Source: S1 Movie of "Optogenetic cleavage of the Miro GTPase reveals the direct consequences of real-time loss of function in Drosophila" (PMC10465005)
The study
The authors built Split-Miro, a version of Drosophila Miro made as two separate parts carrying a light-sensitive protein pair (LOV2 on the N-terminal part, Zdk1 on the C-terminal part), meant to put Miro function under the control of blue light. They test it in cultured cells and in flies.

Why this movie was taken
It is part of the basic characterisation of the tool. Drosophila S2R+ cells were co-transfected with both parts. Magenta is mCherry on the N-terminal part, which holds most of the protein; green is EGFP on the C-terminal part, which contains Miro's mitochondrial transmembrane domain. Overlap of the two looks white. Single panel, live confocal imaging at 25°C. For this type of experiment the methods describe 488-nm (blue) plus 561-nm imaging for 8 s, then 561-nm imaging for up to 3 min; the frames shown do not mark when blue light is on. Printed clock 00:00 to 03:12 (read as min:s), 97 frames, about 2 s apart. Scale bar 10 µm.

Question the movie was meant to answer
Where is each part of Split-Miro in the cell over time when blue light is applied, and does either distribution change?

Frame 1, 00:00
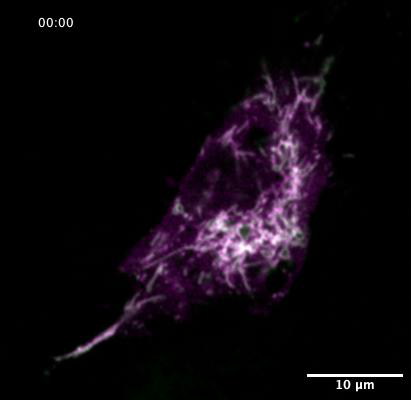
Miro is a GTPase of the outer mitochondrial membrane, anchored by a C-terminal transmembrane segment, while its cytosolic GTPase domains and calcium-binding EF-hands help connect mitochondria to motor proteins through adaptors such as Milton. In Split-Miro that chain is cut: the C-terminal part stays in the membrane carrying Zdk1, and the N-terminal part, which holds most of the protein, is held there only by LOV2 binding Zdk1. From other work, Zdk1 grips LOV2 in its dark state; blue light unfolds the LOV2 Jα helix and breaks the pair, and the pair can re-form in darkness. The movie asks whether the N-terminal part then leaves mitochondria while its anchor stays.

Here the two parts are still largely together. EGFP and mCherry overlap on a dense tubular network beside a large, signal-poor region, probably the nucleus, and on mitochondria extending into the thin cell process. The N-terminal part also forms a faint cytosolic haze that fills the cell body, with little matching EGFP. This may be N-terminal protein in excess of available anchors, or early release, since exciting EGFP itself requires blue light. A rise in this haze as mitochondrial mCherry falls would indicate release; bleaching alone would dim the mitochondria without filling the cytosol.

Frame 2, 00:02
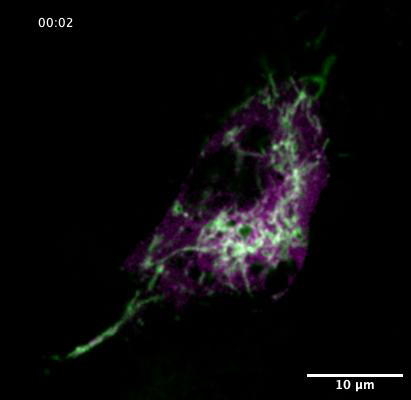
The N-terminal part of Miro is starting to come off mitochondria within about 2 s, while its membrane anchor stays put. Tubules in the network and the thin process shift from mCherry-rich overlap toward EGFP, and the clearest sign of release is local: mCherry rises in the gaps between the densely packed tubules and along the cell margin beside them. Elsewhere, in the far margins and over the presumed nucleus, it falls.

Two things make the change in overlap alone weak evidence. EGFP is about 15% brighter, and mCherry summed over the whole cell is about a quarter lower than at 00:00, roughly as much as on the tubules themselves. Protein that had only moved would not lower the total, so part of this dimming probably belongs to the image. The gain beside the dense network goes against that dimming and therefore argues for release.

The pattern fits blue light opening LOV2 so that it loses Zdk1, with the freed protein so far spreading only a short way from the membranes that held most of it. Release is incomplete: the dense network still shows overlap, perhaps from pairs not yet separated or from cytosolic protein blurred between packed tubules.

The presumed nucleus looks darker than before, but with the whole image dimmed this says little about whether the freed fusion can enter. The mitochondrial network keeps its overall layout.

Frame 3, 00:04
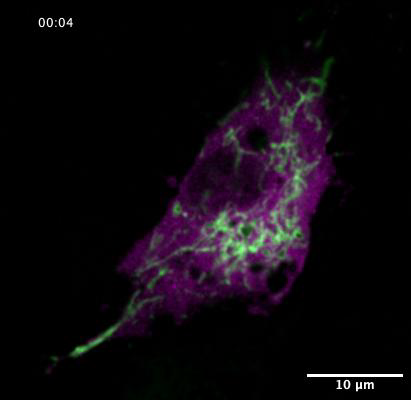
Most of Miro's N-terminal part now appears to be loose in the cytosol, only about 4 s into the movie. mCherry has become more even throughout the cell body and is nearly twice as bright as at 00:00 in cytosol away from mitochondria, while on the tubules it has fallen by about a third, so those in the dense network now show mainly EGFP. Total mCherry is back near its starting level, which is what redistribution predicts and bleaching does not. Freed protein also reaches places with few or no mitochondria: the thin margin at the base of the process and small protrusions outside the body. The cell probably has not spread; its edges are simply being filled with label. A soluble protein of this size could plausibly diffuse that far in seconds.

The C-terminal part remains on the tubules, as expected for a membrane-anchored protein. Some paleness persists there, from remaining pairs or overlying cytosol.

The presumed nucleus shows faint mCherry only slightly above its 00:00 level, although the open cytosol has gained so much, which favours at least partial exclusion of the fusion. The faint signal could be cytosol above or below it, since tubules cross this region, or limited entry. The round, vacuole-like voids stay darker.

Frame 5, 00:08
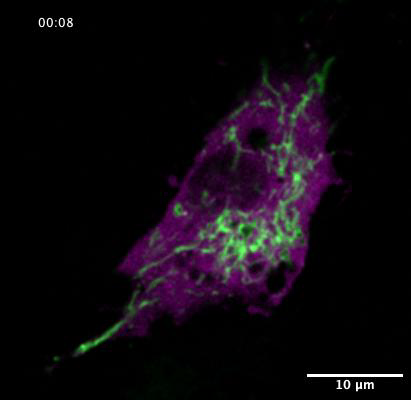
Release of Miro's N-terminal part is close to complete: the fast phase was over by about 00:04, and the remainder is leaving more slowly. Tubules in the dense network and thin process lose more of their pale overlap and show mainly EGFP, while mCherry in cytosol away from mitochondria creeps up by roughly 15% between 00:04 and 00:08. The shrinking steps suggest that most LOV2–Zdk1 pairs are open and that the last freed protein is still spreading or still being released. Blue light is probably still arriving, because EGFP shows tubules in new positions, so it is still being excited.

A small spot beside the ring-shaped mitochondrion at the cell margin keeps its mCherry, perhaps aggregated or degraded fusion protein that light cannot release.

Mitochondria still shift and bend: tubules rearrange at the end opposite the process, and one now curves around a vacuole-like void. Such local motion need not require Split-Miro; endogenous Miro, other linkages or passive cytoplasmic movement could account for it, so no effect on transport can be read yet.

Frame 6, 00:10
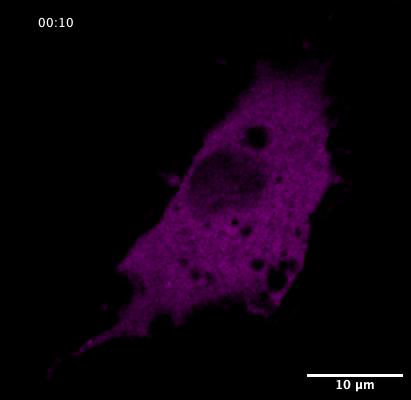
Blue excitation has evidently ended, so the recovery phase can begin, with Miro's N-terminal part still free in the cytosol. EGFP vanishes everywhere at once, as expected from the switch to 561-nm imaging alone; the C-terminal anchor is presumably still on the mitochondria but is no longer being excited.

Seen alone, mCherry fills the cytosol almost evenly and shows no clear mitochondrial network, so release was nearly complete. The last pale overlap on tubules at 00:08 was therefore final release, overlying cytosol or EGFP bleed-through. The spot beside the ring-shaped mitochondrion is gone too, which argues against my suggestion of a light-resistant aggregate.

The presumed nucleus is now a distinct dim oval, favouring at least partial exclusion of the fusion, while round vacuole-like compartments exclude it more fully.

No rebinding is evident. In other work, LOV2 takes tens of seconds to return to its dark state, so mCherry should gradually redraw the mitochondria if Zdk1 recaptures it.

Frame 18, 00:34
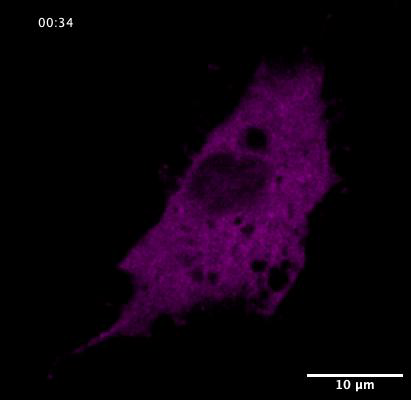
Miro's N-terminal part is still mostly free in the cytosol about 24 s after blue excitation ended, but the first hint of its return to mitochondria may be showing. At first mCherry stays nearly uniform. From about 00:26 the cytosol between the presumed nucleus and the vacuole-like compartments becomes mottled, and by 00:34 short, slightly brighter patches and streaks stand out there and toward the opposite end of the cell. Bleaching would dim the label without concentrating it locally, so early recapture is plausible: LOV2 molecules refold one by one in the dark and bind Zdk1 on the membrane. The streaks are faint, and without EGFP they cannot be matched to mitochondria.

This lag contrasts with release, which took only seconds. The freed protein can cross the cell quickly, so LOV2's dark recovery, rather than diffusion, probably limits rebinding.

The presumed nucleus remains dim, consistent with continued partial exclusion.

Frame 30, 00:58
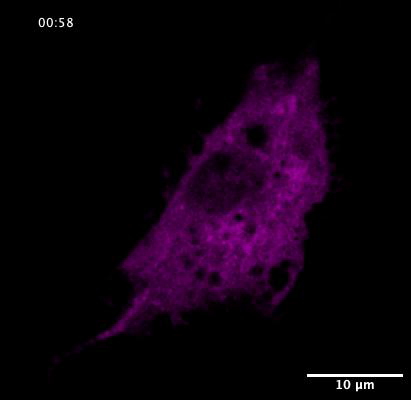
Miro's N-terminal part is now returning to mitochondria, which strengthens the tentative reading at 00:34. The mottling has grown steadily, becoming clear from about 00:50. By 00:58 mCherry gathers in lasting patches and short strands beside the presumed nucleus, between it and the vacuole-like compartments, toward the cell end opposite the process, and as a streak at the process base. Cytosol elsewhere dims, most visibly along thin margins, so protein seems to be moving from the soluble pool onto structures; bleaching alone would not brighten these places.

Recapture is partial: considerable haze remains and few separate tubules can be resolved. The gradual rise over tens of seconds fits LOV2 molecules refolding in the dark and binding Zdk1 one by one.

The cell edge also draws in by about 1.5 µm on the side nearest the vacuole-like compartments, so local thickening could add to some patches. In the process, the far end of the brighter streak shifts about 2 µm toward the cell body between 00:46 and 00:58, leaving the outer process dim. Probably a mitochondrion there is withdrawing, though loss of soluble label could contribute.

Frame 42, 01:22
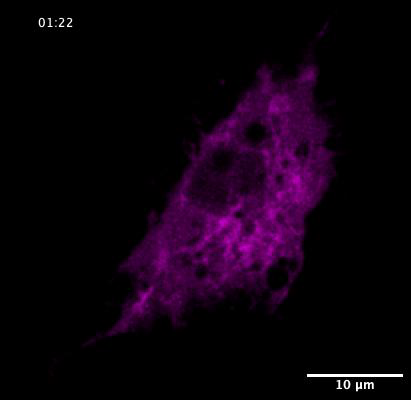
Miro's N-terminal part keeps returning to mitochondria, and the membranes it binds are now recognisable. Between 00:58 and 01:22 the patches sharpen steadily, without a sudden step, into short, partly connected tubules beside the presumed nucleus, among the vacuole-like compartments and at the base of the process. This resembles the EGFP-labelled network seen at the start, so recapture by Zdk1 on the anchored C-terminal part now explains the pattern better than the local cell thickening I considered at 00:58. EGFP is not being excited, so the match remains indirect.

Recovery is incomplete about 72 s after blue excitation ended: cytosolic haze still fills the gaps and margins. Probably many LOV2 molecules have refolded and bound while others remain open, or some N-terminal protein exceeds the available anchors, as the haze at 00:00 suggested.

The outer process loses nearly half its mCherry over this interval while a bright streak builds at its base. EGFP showed a long mitochondrion in that outer stretch until 00:08, so mitochondria have probably withdrawn toward the cell body. The cell also shows a thin projection at the opposite end. Neither change can be tied to Miro's return.

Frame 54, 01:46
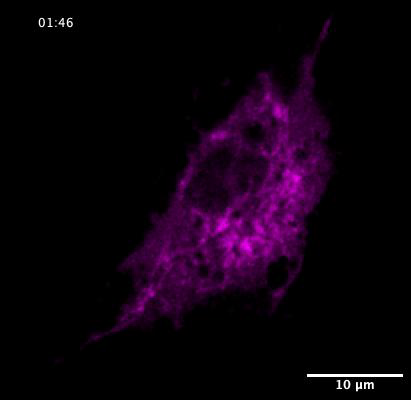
Miro's N-terminal part keeps accumulating on mitochondria about 96 s after blue excitation ended, and recapture now extends clearly beyond the dense central network. Short mitochondria-like segments brighten along the thin margin beside the presumed nucleus, distinct from about 01:38, and near the cell end opposite the process, while fine strands show more clearly at the process base. Cytosol around them dims. Recovery in separate parts of the cell fits a freely diffusing pool meeting membrane-bound Zdk1 wherever mitochondria lie, as LOV2 refolds.

The gain is gradual, with no sign yet that it has stopped. Haze still fills regions with few visible mitochondria, so unbound protein remains, either still in the lit state or in excess of anchors.

The projection at the opposite end reaches its full length by about 01:30; after that its tip holds still while its label becomes brighter and more continuous, roughly doubling since 01:22, and by 01:46 the cell body tapers into it. The brightening may be recapture on a mitochondrion inside the projection, and the taper ordinary edge remodelling; nothing here links either to Miro function. Mitochondria also shift locally, but without an unlit control this cannot be credited to restored Miro function.

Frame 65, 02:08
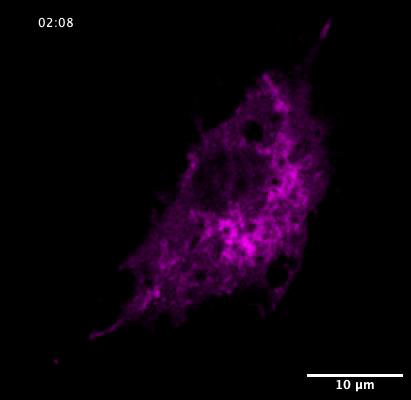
Miro's N-terminal part continues to settle onto mitochondria nearly two minutes after blue excitation ended, but the gain now shows more as sharper contrast than as new territory. The dense tubules along the far side of the presumed nucleus and among the vacuole-like compartments resolve into a finer mesh, and a thin strand stands out in the process while thin margins dim. Faint strands also cross the presumed nucleus, probably mitochondria above or below it, as EGFP suggested at 00:04. Haze persists, so some protein remains unbound.

The mitochondria themselves keep moving: one marginal segment by the nucleus breaks up or leaves the focal plane by about 02:00, and its neighbour slides along the edge. Neither proves restored Miro function.

The tapering of the cell body into the opposite projection, noted at 01:46, did not last. From about 02:00 its base narrows and dims, leaving a brighter tip, perhaps a mitochondrion or local thickening. Edge retraction and loss of soluble label could both contribute.

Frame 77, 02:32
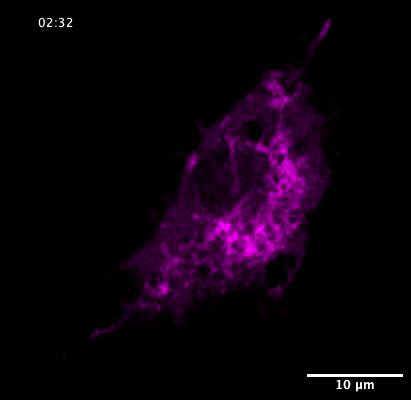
Miro's N-terminal part is now bound to mitochondria well enough for single tubules to stand out, about 142 s after blue excitation ended. The faint strand over the presumed nucleus becomes a distinct tubule by 02:32, and another emerges obliquely at the nuclear edge from about 02:28. mCherry also concentrates in a cluster at the process base, while the cytosol beside the nucleus and along the margins dims. Some of this sharpening may come from mitochondria moving into focus: a small spot over the nucleus appears around 02:20 and is gone by 02:32.

In other work, LOV2 recovers in the dark with a half-time of tens of seconds, so most molecules should have refolded by now. The remaining haze is therefore increasingly likely to be N-terminal protein in excess of anchors, though its slow loss suggests that some recapture, or bleaching, continues.

In the dense network, tubules loop around small dark compartments, and the overall layout persists. Release and rebinding have not visibly collapsed the network within this time.

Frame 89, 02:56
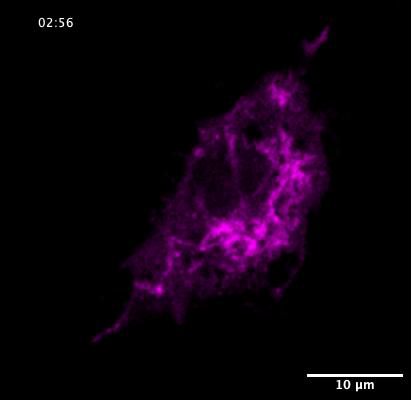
Miro's N-terminal part now outlines longer, more continuous mitochondria about 166 s after blue excitation ended, while total recapture changes little. From about 02:44 a tubule can be followed along the nuclear edge of the dense network, and by 02:56 a thin, angled one runs between that network and the process base. Cytosolic haze thins only slightly, so recovery is probably near its end. Much of this gain likely comes from mitochondria straightening or entering focus, with a small contribution from late rebinding.

The strand over the nucleus persists throughout, supporting a mitochondrion there, whereas the oblique one noted at 02:32 fades within seconds. Some loops around small dark compartments have opened or shifted, so they may have been transient gaps in the mesh.

The marginal mitochondrion beside the nucleus shortens into a round spot, by rounding, tilting or partial loss of focus. In the opposite projection, label gathers into a bent segment while its base stays nearly empty.

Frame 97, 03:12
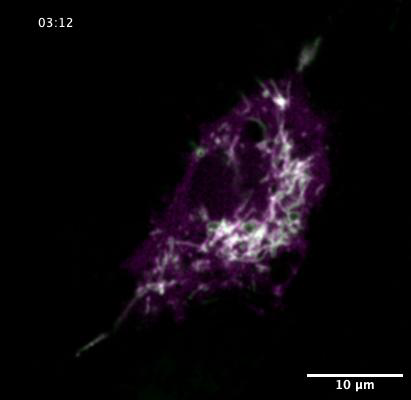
Re-excitation of EGFP confirms the recovery: Miro's N-terminal part has returned to the membranes that carry its C-terminal anchor. mCherry changes little until 03:10, then at 03:12 EGFP reappears on the same dense network, tubules and process-base cluster, which look pale with overlap. Because mCherry already drew this pattern under 561 nm alone, bleed-through cannot explain the match. The anchor remains mitochondrial before and after, while the N-terminal part leaves in seconds and returns over minutes. The contrast between the dense network and the cell periphery is back to its 00:00 level or slightly above. Some cytosolic mCherry persists, as at the start, favouring excess N-terminal protein. This blue exposure should begin another release, but one frame cannot show it.

Recapture is uneven: EGFP dominates a ring at the marginal spot beside the nucleus, so that mitochondrion has probably rounded, and an arc around a vacuole-like compartment.

EGFP also shows that mitochondria have shifted. The outer process holds only about a quarter of the EGFP it had at 00:08, its base about 60% more, and the opposite projection more than twice as much, so mitochondria withdrew from one process and entered the other. In the last seconds the labelled process tip advances again by about 2 µm, while the label in the opposite projection is drawn toward the cell. Without an unlit control, none of this shows lost or restored Miro function.

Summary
Miro links mitochondria to motor proteins through its cytosolic domains. In Split-Miro, those domains stay on the membrane only while N-terminal LOV2 grips Zdk1 on the C-terminal anchor; from other work, blue light breaks this pair. At 00:00 both parts overlap on a tubular mitochondrial network, with some N-terminal protein in the cytosol. Within 2 s the N-terminal part starts leaving, first detectably beside the dense network, and by about 00:04 to 00:08 most fills the cytosol while the anchor stays on the tubules. From 00:10 EGFP is no longer excited, so blue light has evidently stopped. The N-terminal part stays diffuse at first, gathers faintly by 00:34, clearly by 00:58, and redraws tubules from 01:22. Half of the return is reached about 80 to 90 s after blue light ends, and recovery slows by about 02:56. At 03:12 both parts overlap again about as strongly as at the start. Release takes seconds, so diffusion is not the slow step; LOV2's dark refolding probably limits return, since isolated LOV2 recovers with a time constant near 80 s at 22°C (PMC3903614). Mitochondria move and bend locally throughout and largely leave the outer process, but the central network does not collapse.

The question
The C-terminal part is on mitochondria whenever EGFP is visible (00:00 to 00:08 and 03:12) and does not detectably leave them, although the mitochondria themselves shift. The N-terminal part changes: mostly mitochondrial at 00:00, largely cytosolic by 00:04 to 00:08, diffuse at 00:10, and largely mitochondrial again by 03:12. The movie answers clearly for this cell that only the N-terminal part changes compartment, reversibly. It answers partly on cause: illumination is inferred from EGFP, there is no unlit or non-binding control here, and the anchor is unseen from 00:10 to 03:10. A companion recording of two cells given a blue pulse of about half a second shows the same release and return, with half of the return in roughly 30 s. Whether Miro's function is lost or restored cannot be judged here; in a companion recording under continuous blue light, Split-Miro mitochondria become rounder over one to two minutes, much longer than the exposure in this movie.

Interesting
1. Mitochondria redistribute between the cell's two ends. From 00:08 to 03:12 EGFP in the outer process falls to about a quarter, rises by about 60% at its base, and more than doubles in the opposite projection, while total EGFP falls about a tenth. The shift is visible; whether losing Miro's N-terminal part caused the withdrawal is unknown, since ordinary transport, process retraction or focus could do it. The same illumination with wild-type Miro, and several unlit cells, would test this.

2. EGFP dominates rings around small dark compartments in the dense network and an arc around a vacuole-like one at 03:12, despite good overlap nearby; a similar spot is present at 00:00. These could be curved mitochondria with few N-terminal partners, or anchor on other membranes, such as lysosomes or ER. The pattern is visible, its identity uncertain. Organelle markers and correlative electron microscopy would distinguish them.

3. Cytosolic N-terminal protein is present at 00:00 and remains at 03:12 at a similar level. It may exceed available anchors, or some may be cleaved or unable to bind. Early release explains it less well, because a companion recording shows similar haze before its blue pulse. Moderate confidence in excess. Varying the plasmid ratio and immunoblotting would test these.

